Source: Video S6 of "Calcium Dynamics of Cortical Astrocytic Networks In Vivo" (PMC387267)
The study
The authors put a calcium dye on the exposed somatosensory cortex of urethane-anaesthetised juvenile rats and use two-photon laser scanning microscopy to follow calcium in astrocytes of the superficial layers. They compare baseline with local bicuculline, a GABA-A receptor blocker used to change neuronal activity.

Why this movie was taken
It is an example of the in vivo recordings, from a 14-day-old rat. Cells are loaded with Fluo-4 AM (shown in grey, brighter when cytosolic calcium rises); the paper takes most of the brightly loaded cells to be astrocytes. Single panel, one field of view. Images were taken at 2 Hz for 10 min and compressed to 36 s of playback; the file has 1200 frames. No clock is printed. The white bar at lower left is 50 µm. The caption does not say whether this is baseline or bicuculline, nor the imaging depth.

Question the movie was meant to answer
Does the Fluo-4 signal of individual cells in the intact cortex change over 10 min, in which cells and when, and how steady are the cells' position and brightness?

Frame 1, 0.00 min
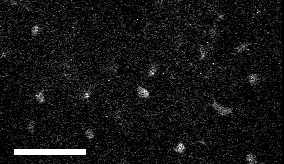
Astrocytes in the superficial somatosensory cortex of a living 14-day-old rat have taken up Fluo-4 AM, which their esterases trap in the cytosol as a calcium reporter. Astrocytes do not fire action potentials. From other work, transmitters such as glutamate and ATP act on their G-protein-coupled receptors, and IP3 then releases calcium from the endoplasmic reticulum before pumps take it back up, giving rises that last seconds to tens of seconds. Gap junctions and released ATP can link neighbours, so the recording can test whether cells signal alone or together, and 2 Hz sampling is fast enough for such slow events.

At the start, about a dozen cells stand out as separate somata, mostly 6–9 µm across and tens of micrometres apart, while the neuropil between them is near background. Fine processes are mostly unresolved, so this is largely a view of somatic calcium. Two elongated profiles toward the right may be obliquely cut cells or astrocytic endfeet along a vessel, though no vessel is labelled. The central soma and one near the lower edge are brightest, but a single frame cannot separate high calcium from heavier dye loading or better focus. This frame therefore serves as each cell's reference; isolated bright pixels are detector noise.

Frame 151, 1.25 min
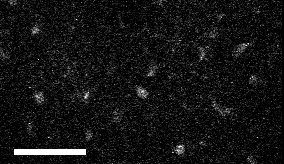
The astrocytes stay near their resting calcium over these 75 s: no soma shows a rise and fall of its own, and no brightening passes from one cell to the next. The same cells remain in place with only slight displacement, and the central and lower somata stay bright throughout. Their brightness is therefore not the peak of a brief transient; steady differences in dye loading or focus, or a sustained calcium difference, would explain it better.

Near 0.4 min the soma just above the central one, the round cell, the curved profile on the right and the cells near the scale bar and lower right edge all brighten a little together, then dim. Over the same seconds the cell below and left of the central soma, the small upper-right cell and the elongated cell near it do the reverse. Somata this far apart would hardly share one calcium signal while others mirror it, so the cortex probably moves slightly in depth, exposing other sections of each cell.

A dark, rounded gap about 17 µm wide at the upper margin, lined by a faint wall, is probably a blood vessel. Astrocyte endfeet are known to enwrap cortical vessels [PMC8980042], so the wall may be loaded endfeet, though no vascular marker confirms it.

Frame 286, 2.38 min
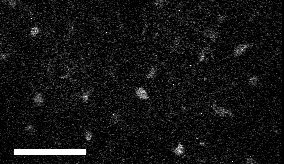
The astrocytes still hold near-resting calcium: no soma completes a rise and fall over this minute, and nothing spreads between neighbours. The central and lower somata remain the brightest in almost the same places, so Fluo-4 is being retained without obvious bleaching or leakage, and their brightness now looks even more like a stable difference between cells.

The weakly loaded cells are quieter than before. The curved profile on the right holds a nearly constant signal from about 1.4 min, as does the faint cell below and left of the central soma. The round cell and the cell above the central soma drift down only slightly. Momentary changes in their outlines are no larger than the detector noise of single images, so they report neither calcium release nor a new shift in depth.

In the last second or two the central soma begins to look brighter than at any time in this minute. That is too little to call a transient yet, but astrocyte calcium can rise within seconds, so this may be the foot of one.

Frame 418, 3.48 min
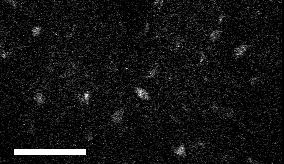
The central astrocyte gives the first clear calcium transient of the recording. Its whole soma roughly doubles in Fluo-4 signal between about 2.37 and 2.42 min, falls halfway by 2.6 and is close to baseline by 2.8, so the event lasts about 25 s with a rise of only a few seconds. That suits IP3-driven release from the endoplasmic reticulum followed by reuptake, though the pathway and trigger are unseen. In older anaesthetised rats, spontaneous somatic events have a median length of 22 s and persist when neuronal spiking is blocked [PMC2424136], so no neuronal trigger need be assumed. No other soma rises with it, which rules out a field-wide change in focus or excitation and shows a signal confined to one cell. Its steady brightness noted earlier is therefore a baseline on which it can still signal.

From about 3.1 to 3.5 min, the curved and round profiles on the right, the soma above the central one and the cells at lower left weaken together. The cell below and left of centre, the small soma left of centre and the small upper-right cell strengthen over the same seconds. This matches the opposed groups seen near 0.4 min, so the small soma's gain is probably a depth shift, not the start of a calcium rise.

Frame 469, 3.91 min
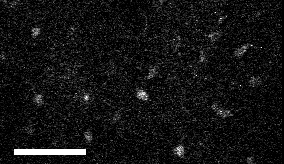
The astrocytes show no convincing new calcium transient in these 26 s; what changes is mostly which part of each cell lies in the imaged plane. The small soma left of centre gives no further rise, as the cell below and left of the central soma fades from about 3.69 min. Over the same period the small cell near the scale bar becomes clearer, then by 3.91 min the curved profile on the right and the round cell above it return. This reverses the earlier pattern, so tissue movement in depth explains it better than several separate calcium signals. Breathing, pulsation or slow swelling of the living cortex could cause it. The curved profile regains its signal along the same course as the other cells of its group, so nothing marks out a local calcium rise there.

The central soma looks rounder, probably a different section through it, yet its brightness hardly changes. This supports reading its doubling at 2.4 min as calcium.

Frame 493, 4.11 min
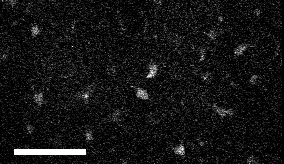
The cell just above the central soma now produces a strong calcium transient. Its Fluo-4 signal is faint at 3.94 min, jumps to its maximum, more than twice its starting level, by about 3.97 min and stays high to 4.11 min. A rise within about 2 s and elevation for at least 8 s would fit rapid IP3-driven release from the endoplasmic reticulum, with slower clearance by pumps, although the trigger is unseen. The lower, tapered end is brightest, perhaps where a process leaves the soma; calcium or dye may be uneven there.

The central soma, only about 16 µm away, does not rise with it. The curved profile and the cells near the scale bar are also brighter than at 3.5 min, but they climbed over tens of seconds as the tissue shifted; that is far too slow to explain a 2 s jump. The cell is probably an astrocyte, but Fluo-4 alone cannot exclude a neuron.

About 7 s after this jump, a small spot some 38 µm to its right doubles within 2 s, near 4.1 min. It could be a process of another astrocyte answering the first cell, or an independent event; one pair cannot show which.

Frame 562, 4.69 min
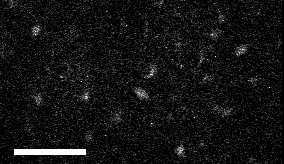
The cell just above the central soma is slowly clearing the calcium from its transient. Its Fluo-4 signal stays near its peak to about 4.28 min, drops to a shoulder between 4.4 and 4.6 min and is dim and patchy by 4.69 min, so a rise of about 2 s is followed by a decline lasting some 40 s. Reuptake into the endoplasmic reticulum and extrusion by pumps could produce this, with the shoulder perhaps reflecting continued IP3 release or calcium entry, which the dye cannot separate. The tapered lower end stays relatively bright for most of the decline.

The small spot about 38 µm to its right does not fade with it: it holds about twice its starting signal throughout. A plateau this steady in something only a few micrometres across suggests sustained calcium in an astrocyte process. From about 4.4 min a second process, roughly 44 µm to the left and just above the small soma left of centre, also begins to brighten. Activity is thus not confined to one cell, although the central soma and the bright cell near the lower edge show no delayed rise. These delayed sites lie on opposite sides, so a diffusing messenger is possible, but nothing visible crosses the space between.

The curved profile on the right weakens while the cell below and left of centre becomes clearer, so a depth shift may exaggerate the late dimming.

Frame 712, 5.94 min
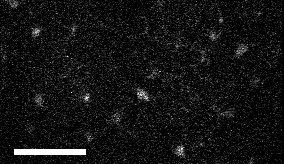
The cell just above the central soma finishes clearing its calcium while small processes on either side carry on. Its Fluo-4 signal still outlines the tapered lower part at 4.90 min, is close to background by 5.10 min and stays low through 5.94 min, so decay took about a minute from the peak and the cell does not fire again.

The spot to its right keeps its plateau until about 5.2 min, then falls to its starting level within several seconds; it was raised for about 70 s. The process above the small soma left of centre peaks near 5.0 min and declines over the next minute. Such signals, with no matching rise in a nearby soma, suggest calcium handled locally within astrocyte processes. In layer 1 of older rats, different processes of one astrocyte fluctuate independently [PMC2424136].

The central soma gives a second, smaller transient, up about a third at 5.57–5.62 min and over within about 10 s. From about 5.5 min a process running from the curved cell on the right toward the centre also brightens, the soma rising slightly near 5.8. This outlines a branch of that cell and argues for a cell with its own arbor, not a stretch of vessel-lining endfoot. The lower bright soma keeps its signal throughout, so none of this is general dye loss or gain.

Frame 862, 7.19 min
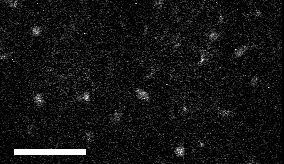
Calcium signals now appear mainly in astrocyte processes, while the somata stay near rest. A branched structure between the vessel profile and the small upper-right cell brightens from about 6.05 min, peaks near 6.3 and fades over the following half minute. A small structure about 30 µm to the lower right of the central soma emerges by 6.2 min, is strongest at about 6.75–6.95 min and is weaker but still raised at 7.19 min. Near 6.3 min the process leading from the curved cell toward this structure is bright too, so the structure may belong to that cell's arbor, although no continuous link is resolved.

The somata that earlier exposed depth shifts hold nearly constant over this minute, so movement in and out of the plane is a poor explanation. Local release within processes fits better. Because the sites are active tens of seconds apart and each lasts tens of seconds, they look like separate calcium domains within the neuropil.

The thin, tapered profile at upper right starts to brighten at its lower end from about 7.1 min, perhaps another such event. The cell above the central soma has not fired again, and the central and lower somata show no matching rise, giving no sign of a coordinated network response.

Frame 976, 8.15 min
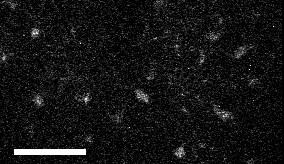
The rounded cell near the right edge gives a clear calcium transient. Its Fluo-4 signal is weak at 7.51 min, rises to a first peak near 7.62, sags briefly, climbs to a higher peak near 7.77, over twice baseline, and is back to rest by about 7.95, so the whole event lasts some 23 s. Two peaks within one event would fit two bouts of IP3-driven release with incomplete reuptake between them. The elongated cell above it and the central and lower somata do not follow the same course, and the cells that mark depth shifts stay level, so this is not movement.

From about 8.0 min the elongated, curved cell at lower right, roughly 30 µm away, brightens together with the process that runs from it toward the centre. A soma and its branch rising together point to calcium in that cell, not a new section through it; its fall is not yet seen. It starts just as the rounded cell recovers, which could reflect coupling, shared input or coincidence; two cells cannot show which.

The thin tapered profile stays bright at its lower end from 7.19 to about 7.45 min, then fades, a local event of some 20 s. The small structure lower right of the central soma returns to rest by about 7.75 min, ending a signal of more than a minute.

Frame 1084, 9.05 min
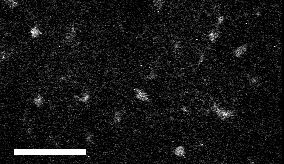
The astrocytes on the right become more active over these 54 s. The elongated, curved cell at lower right completes the rise suspected at 8.15 min: its Fluo-4 signal stays raised, peaks near 8.5 min and has sunk back toward rest by 8.87. A slight depth shift may deepen the fall, since the cell below and left of the central soma is clearer then. At about 8.95–9.0 min the curved cell more than doubles again within some 5 s, its second event in a minute.

Meanwhile a small cell near the upper right margin brightens at about 8.73 min, together with a process running beyond the field. The small upper-right cell below it, roughly 13 µm away, follows about 5 s later, rises by nearly half and stays high. That order and spacing would suit a signal passing between neighbours through gap junctions or released ATP, or two cells answering one input; the path itself is not seen. Other cells whose brightness follows depth in the same sense do not step up with them, so movement is unlikely.

The rounded cell near the right edge stays dim, and the central and lower somata remain near baseline. The cell above the central soma varies only weakly, far below its 3.97 min event.

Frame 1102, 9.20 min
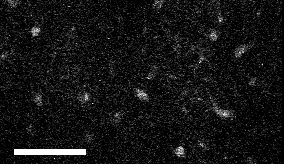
Several astrocytes now hold raised calcium at once. The elongated, curved cell at lower right keeps about twice its earlier Fluo-4 signal over these 9 s, and fine branches fanning from it toward the centre brighten with it, over roughly 25 µm. An arbor that lights up around its soma shows calcium rising through much of one astrocyte, which a different section through the cell would not produce. Its momentary dip near 9.1 min is no larger than the noise of single images.

The small upper-right cell and the one near the margin above it are easing down from their own events, as expected when reuptake overtakes release. On the far left, between the upper soma and the small soma left of centre, a patch of fine process brightens briefly near 9.05 min and fades again, with no bright soma inside it. The upper-left soma is also a little brighter than a minute ago, too little to call an event.

The rounded cell near the right edge and the cell above the central soma stay faint, and the central soma holds its baseline. The new activity therefore involves particular cells and processes, not the whole field.

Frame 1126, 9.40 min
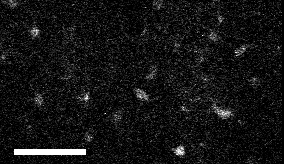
The bright astrocyte near the lower edge fires its first clear transient of the recording. Its Fluo-4 signal, already edging up, steps from about 9.30 min to a peak near 9.36, roughly half above its earlier steady level, and is still high at 9.40. Until now this soma was a steady reference, so its rise shows again that a bright resting signal does not prevent signalling.

Within a couple of seconds of that step, the small spot about 38 µm to the right of the cell above the central soma, raised earlier around 4.1–5.2 min, doubles again at 9.34 min. It now lies some 25 µm from the curved cell at lower right, whose soma and fan of branches are still brightening. The spot may be reached from that arbor, or may fire on its own. The small structure lower right of the central soma is modestly raised as well, and at the left a patch of fine processes starts to brighten near 9.35 min.

The small upper-right cell has returned close to rest. The cell above the central soma remains far weaker than at its 3.97 min event, and the central soma holds near its baseline, so these nearly simultaneous starts are selective and not a change in illumination.

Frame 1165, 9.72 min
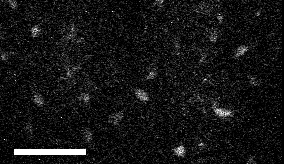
Calcium activity is now widespread but patchy. The bright soma near the lower edge clears most of its transient, settling by about 9.6 min somewhat above its old level. The elongated, curved cell at lower right stays at its highest Fluo-4 signal so far, with its fan of branches still lit, a plateau now of about 40 s. Continued release or calcium entry could balance the pumps to hold it there.

On the left, between the upper soma and the small soma left of centre, a column of fine processes some 45 µm long brightens, its lower part first and its upper part by about 9.66 min. No soma inside it is bright, so this looks like calcium in the arbor of an astrocyte whose body lies out of plane, or in several cells' interlacing branches. The spot above the curved cell sags after 9.5 min and steps up again at 9.70, and the cell near the upper right margin gives a second brief rise near 9.57. The small structure lower right of the central soma returns to rest by about 9.6 min.

The central soma holds its baseline and the cell above it stays faint, so the spread of activity leaves some close neighbours untouched.

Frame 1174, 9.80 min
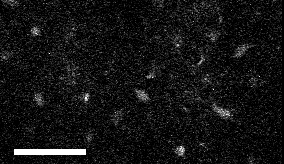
A new group of processes at upper right switches on within these 5 s. The branched structure between the vessel profile and the small upper-right cell, active once around 6.3 min, begins to brighten near 9.75 min and about doubles by 9.80. The thin, tapered profile below and to its right, roughly 20 µm away, follows within two or three seconds and becomes a sharp, curved line. Both return at sites that signalled before, which suggests lasting parts of astrocytes with a readiness to release calcium there.

The spot just below the thin profile is already bright again, and the curved cell with its branches lies below that, so active sites now form a chain along the right side. The lower members were active first, which would fit a signal handed upward from branch to branch, but independent starts cannot be excluded. The left column of processes also stays bright.

The curved cell keeps the same outline and almost the same signal, and its neighbours that usually reveal depth shifts do not change together, so movement does not explain these starts. The small soma left of centre flickers only within the noise. The central soma keeps its baseline, and the lower soma stays slightly above its own.

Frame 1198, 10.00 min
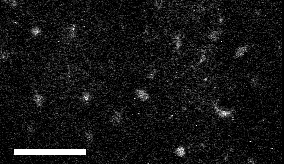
The astrocytes end the recording at their most active. Over these last 12 s the branched structure near the vessel profile, the thin process below it and the spot beneath that all hold roughly one and a half to two times their resting Fluo-4 signal, and the left column of processes stays raised. The elongated, curved cell at lower right begins to decline from its plateau but is still well above rest. Its outline does not really change; apparent straight and bent shapes are noise within single images.

Over 10 min, at least five somata signalled: the central one, the one above it, the rounded cell near the right edge, the curved cell and the bright soma near the lower edge, with the two small upper-right cells very likely as well. Up to about 8 min their events came minutes apart, as mostly independent signals. In the last minute many cells and processes were active together, with starts staggered by seconds and scattered over the field, not one smooth wave. A shift in local network state, an ambient transmitter, a drug or a response to prolonged illumination could raise activity this way; the movie cannot say which. The central soma and its dim neighbour took no part, so dye, focus and laser power do not explain it.

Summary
Astrocytes signal with slow calcium rises. From other work, receptors trigger IP3-driven release from the endoplasmic reticulum, and pumps then clear the calcium. Here most Fluo-4-loaded somata stayed near rest for about 8 min, broken by separate events. The central soma doubled within seconds at 2.4 min and recovered by 2.8, with a smaller event at 5.6. The cell above it rose within about 2 s at 3.97 min and was near background by 5.1. The round cell near the right edge rose and fell between 7.56 and 7.95 min, with two peaks. Fine processes signalled too, some for over a minute with no matching rise in a nearby soma. From about 8.7 min activity grew: two small upper-right cells, the curved cell with its arbor, the soma near the lower edge (9.36 min) and process patches on both sides were active, several at once. The initiating transmitter, the release pathway and any neuronal trigger were not observed; in older anaesthetised rats spontaneous somatic events persist without neuronal spiking [PMC2424136].

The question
The movie answers it well for timing. Individual cells change by up to two or three times baseline, in events of about 10 s to over a minute, at times given above. Sparse, mostly unsynchronised activity gave way in the last minute to an active area several times larger than in any earlier 20 s. Positions are steady: the field slid about 1 µm in the first 2 min and again briefly near 8.2 min. Until about 7 min, however, weakly loaded cells changed mainly in two opposed groups, at 0.4, 3.5 and 4.1 min, as expected from tissue moving in depth. Events that stand apart from those groups are calcium. The central and lower somata otherwise kept a baseline stable to roughly 10–15%. The movie cannot show bicuculline's effect, because the condition is not stated.

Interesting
First, recovery differed: about a minute in the cell above the centre, but about 25 s in the central and round cells. Longer IP3 release, calcium entry or slower clearance could explain it. I am confident of the difference, not its cause; blocking IP3 receptors or calcium entry would test it.

Second, a spot and a process on either side of that slow cell, about 40 µm away, brightened roughly 7 s and 30 s after it. This may be cell-to-cell signalling or coincidence. Confidence is low; repeated events, with gap junctions or ATP receptors blocked, would decide.

Third, the late surge started at scattered sites, though on the right it climbed from the curved cell's arbor through the spot to the thin process in about 50 s. That could be a relay between branches, a common modulator, a drug effect or stress from illumination. Longer recordings with neuronal activity monitored, lower laser power and a calcium-insensitive dye would separate these.

